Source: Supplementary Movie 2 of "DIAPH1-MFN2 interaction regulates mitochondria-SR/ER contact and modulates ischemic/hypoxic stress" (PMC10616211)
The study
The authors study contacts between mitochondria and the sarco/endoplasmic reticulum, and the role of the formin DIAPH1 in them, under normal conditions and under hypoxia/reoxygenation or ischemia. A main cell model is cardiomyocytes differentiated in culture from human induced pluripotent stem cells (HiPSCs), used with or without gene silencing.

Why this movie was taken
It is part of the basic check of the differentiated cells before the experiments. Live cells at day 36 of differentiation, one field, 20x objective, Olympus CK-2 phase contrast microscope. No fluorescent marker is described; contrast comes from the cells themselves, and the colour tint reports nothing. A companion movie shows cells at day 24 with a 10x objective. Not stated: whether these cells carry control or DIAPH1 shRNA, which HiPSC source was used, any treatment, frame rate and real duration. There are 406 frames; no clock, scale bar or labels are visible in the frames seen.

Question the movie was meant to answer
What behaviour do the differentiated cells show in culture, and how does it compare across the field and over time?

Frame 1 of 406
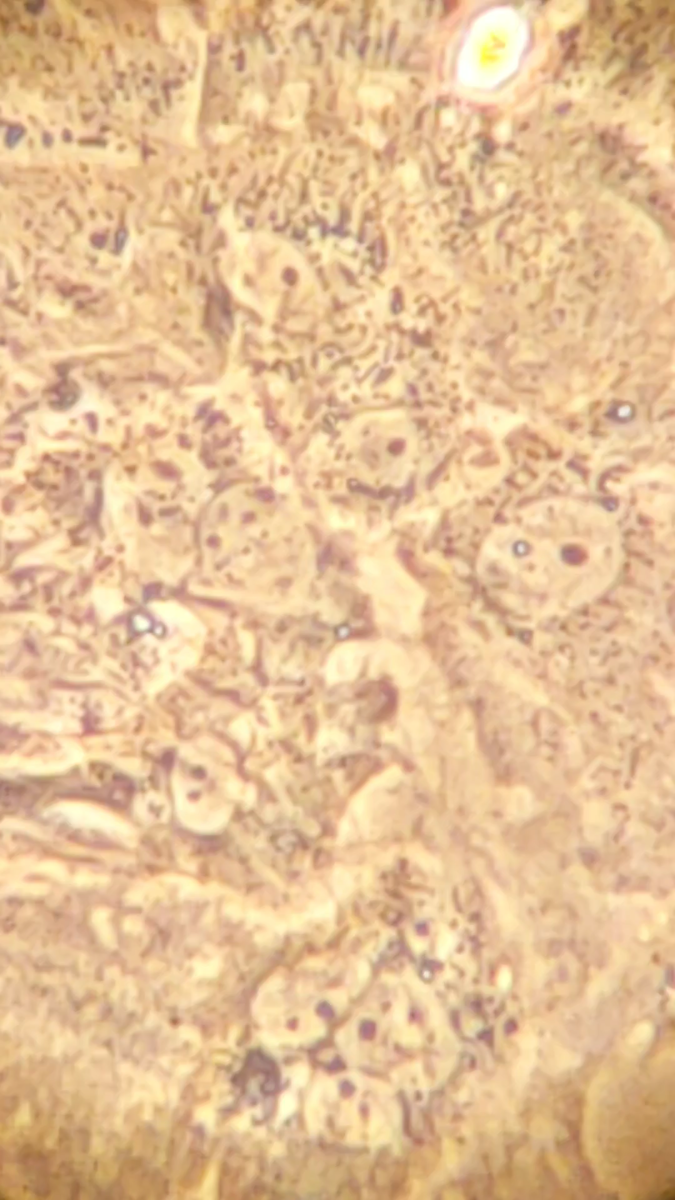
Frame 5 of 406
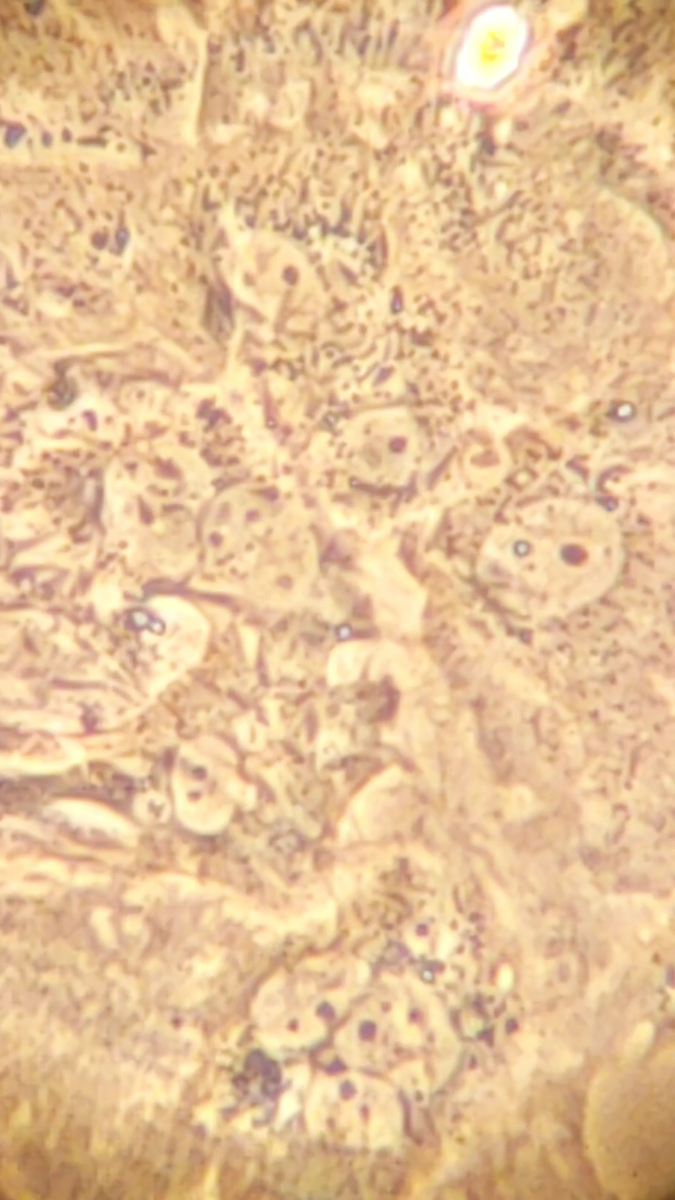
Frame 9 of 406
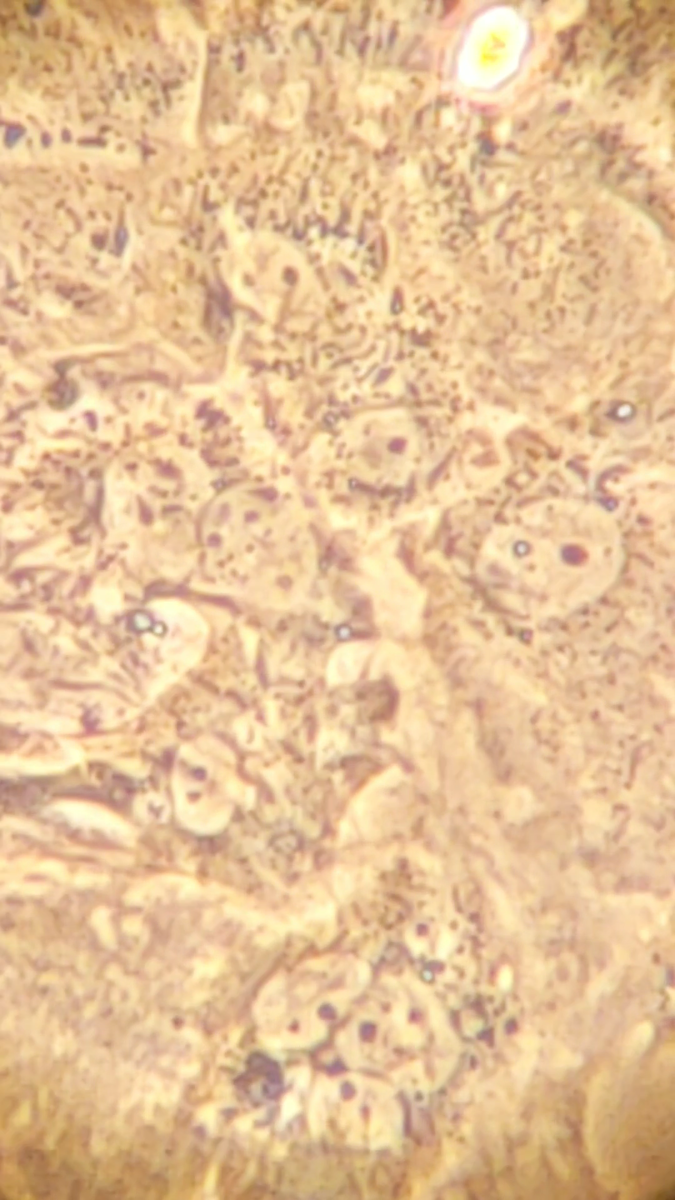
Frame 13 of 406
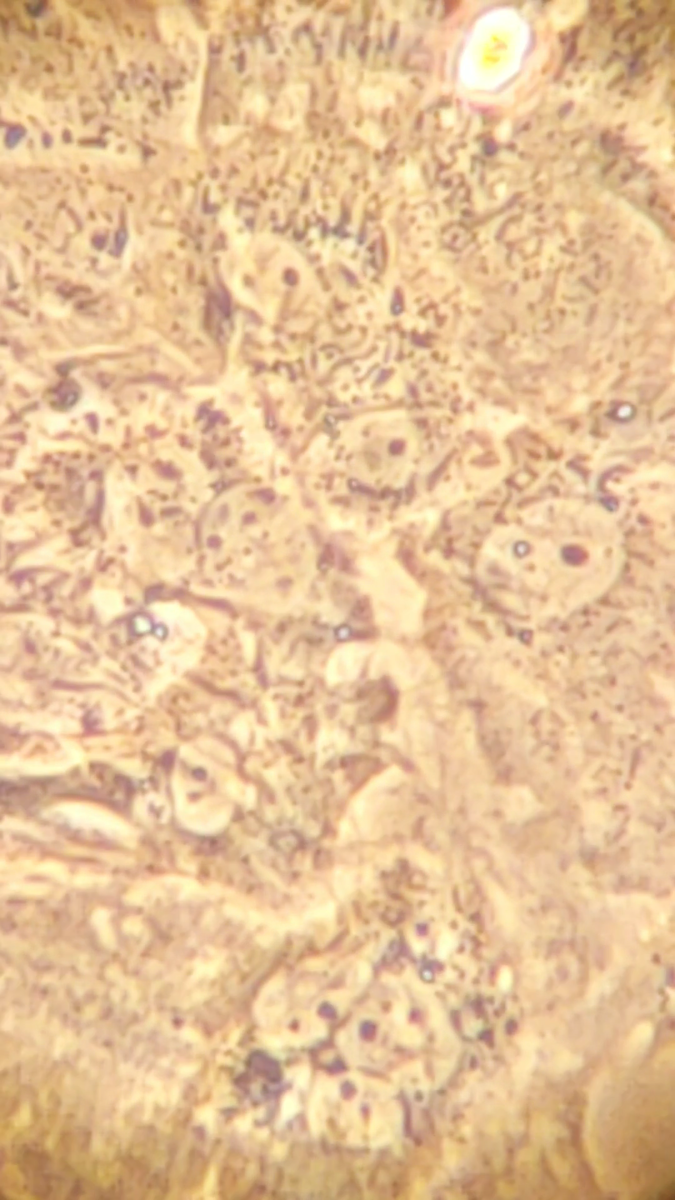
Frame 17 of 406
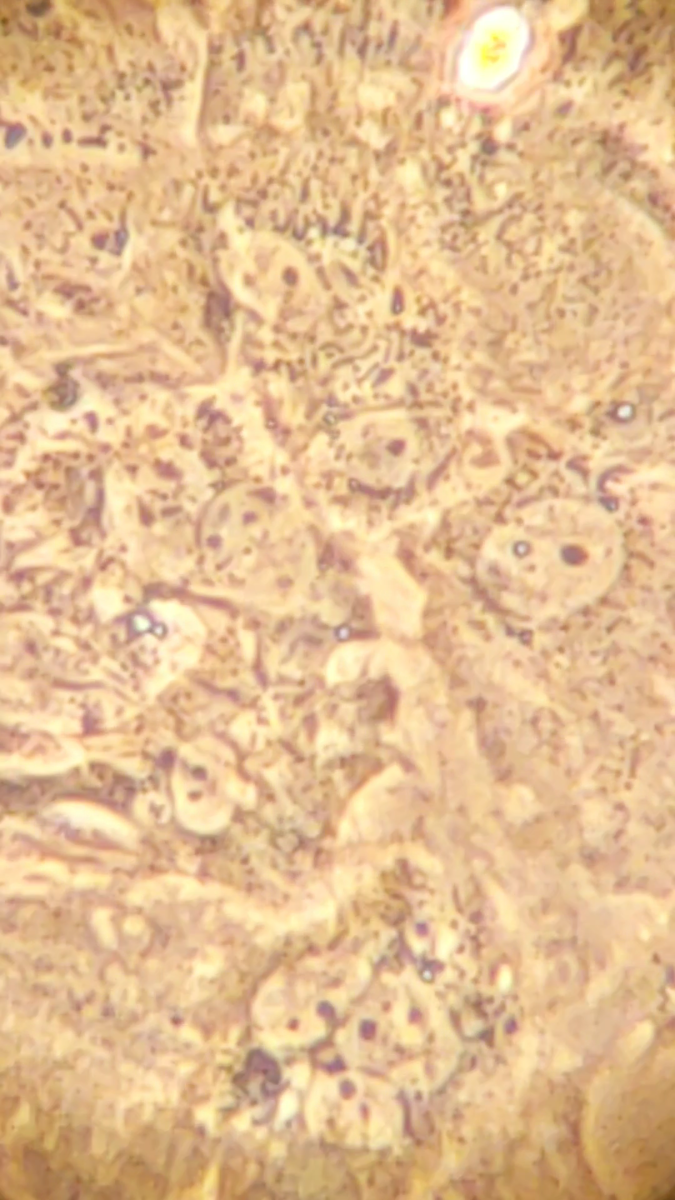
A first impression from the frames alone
The three-nucleus cluster lags the patch by one to three frames in a 16-frame cycle, which may be too long for ordinary electrical conduction over so short a distance. Seen (notes): the cluster shares the rhythm with about 40% of the displacement, moves in another direction and turns round later; the kymograph across its edge shows only a small ripple. Established: conduction in coupled hiPSC-cardiomyocyte sheets is usually on the order of centimetres per second or faster, so it should cross this distance in milliseconds. Inference: at ordinary video rates a lag of one or more frames would be tens of milliseconds. That favours slower local contraction kinetics, a tortuous or poorly coupled path, or viscoelastic dragging over simple wave travel. The frame rate is unknown, so this is conditional.

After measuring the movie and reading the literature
Heart cell cluster turns late; cause unresolved
In a beating sheet of stem-cell-derived heart cells, one cluster reaches its turning point about one video frame after the strongest-moving patch in every beat measured, but delays as large occur between two directions of motion within the patch itself, so the lag need not mean slow electrical conduction, and whether the cluster also starts late cannot be settled from this movie.

Heart cells grown as a sheet pull on each other as well as on the dish. When they are triggered together, a given spot goes where the stronger neighbour pulls it and may change direction in mid-beat. The question was whether a three-nucleus cluster that turns round late shows an electrical signal arriving late.

What cannot be settled comes first. The deciding test is whether the cluster also starts late. My onset measure on total displacement suggested it did not (later in 3/24 beats at 10%), but it failed its control: with the cluster trace delayed by a whole frame it still read 'early'. The cluster is moving before the beat, which hides its start. Vertical motion alone starts later in 24/24 beats, and total displacement with pre-beat drift removed in 23/24, by 0.47 frame at 10%; compression alone gave 0.41 in a zero-lag synthetic movie. Nucleus B, the quietest, was not late in the direct test (11/24) but was with two other settings (19/24, 18/24). Onset is therefore undecided.

The late turn itself is seen. In 24/24 usable beats of about 16 frames, the cluster reached its lowest point after the patch reached its highest, by 1.24 ± 0.08 frames, with 38% of its displacement. The value moves between 1.0 and 1.7 with reference and movie half, and compression can contribute 0.2-0.7.

The best evidence that such a lag needs no conduction delay comes from the patch: its sideways and upward motions are offset by 1.22 frames at the peak and about 1.8 at threshold, 24/24 beats each. The cluster's nuclei also move in loops, left and then down. This fits local mechanics in an uneven sheet, but the mechanism is inferred. Against it, the strip between patch and cluster is also later than the patch (24/24 at 25%), which a spreading signal could give.

The reader was right that simple wave travel at reported speeds, 1.4 to over 10 cm/s, would cross this distance in milliseconds, and right to make the conflict conditional. Frame rate remains unknown; 30 per second is inferred from keyframes.

The source paper says only that the cells beat in synchrony. Early and late areas side by side despite identical action potentials are already described on rigid plastic (PMC9299844). What is left here is one field of a known kind, with cause untested.

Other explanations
(1) Late electrical activation of the cluster or a cell beside it: about 20%. For: vertical onset later in 24/24, drift-corrected onset later in 23/24, strip between also late. Against: drift-corrected 10% lag +0.47 is close to the compression bias +0.41; nucleus B not late in its most direct test (11/24) though late in two variants; the required speed, about 1.6 mm/s with an assumed 65-70 um and 30 fps, is below the slowest wave quoted in PMC13628578, 1.4 cm/s. Not excluded.
(2) Compression holding weak motion: about 15% that it makes up most of the turning lag. For: 0.2-0.7 frame from zero true lag. Against: turning lag is larger, and similar in all keyframe-phase bins. The real encoder is unknown.
(3) Slower intrinsic kinetics or passive viscoelastic dragging: not separable from the best explanation and counted with it. Simple dragging by the patch is disfavoured because vertical motion is opposite.
(4) Rolling shutter: below one frame (established knowledge). 
(5) Camera or stage motion: subtracted; turning lag survives, but onset values change with the reference.

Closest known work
Nearest: PMC9299844 (opened): hiPSC-CM monolayers on glass or plastic show multiphasic contraction with early and late squares side by side (start-time map scale 0-40 ms in a 300 x 300 um field), though action potentials are identical; a model gives delayed transients on stiff substrate; the pattern is nearly abolished by detachment. Same: cell type, label-free motion, local timing differences over short distances. Differs: they have voltage, timing and substrate tests. Left as new here: only one more field with this behaviour, without its cause tested.
PMC7511828 (opened): excitation propagates one way while contraction starts at multiple sites with varied excitation-contraction intervals; passive stretching suggested; sheet scale.
PMC13628578 (opened): conduction 1.4 cm/s to above 10 cm/s; 10-20 ms time step limits resolution. Supports the reader's conduction premise.
PMC10487143 (opened): no conduction value found with the words searched.
PMC3123623 (not opened, search abstract): propagation across fibroblast links is slower; a lead for late activation.

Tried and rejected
My first conclusion, that the cluster does not start late, is withdrawn: the total-displacement onset test could not see an imposed one-frame delay in the cluster. My statement that tissue between patch and cluster is earlier is also withdrawn: it is later than the patch. Whole-frame difference as a beat signal: dominated by keyframe jumps. Acceleration kink as a single onset: locks on the second phase in the cluster. Fundamental-frequency phase per axis: differs between u and v in one region, so not a conduction measure. 'rightnuc' displacement: too small for timing. In Movie 1 frame rate could not be obtained either.

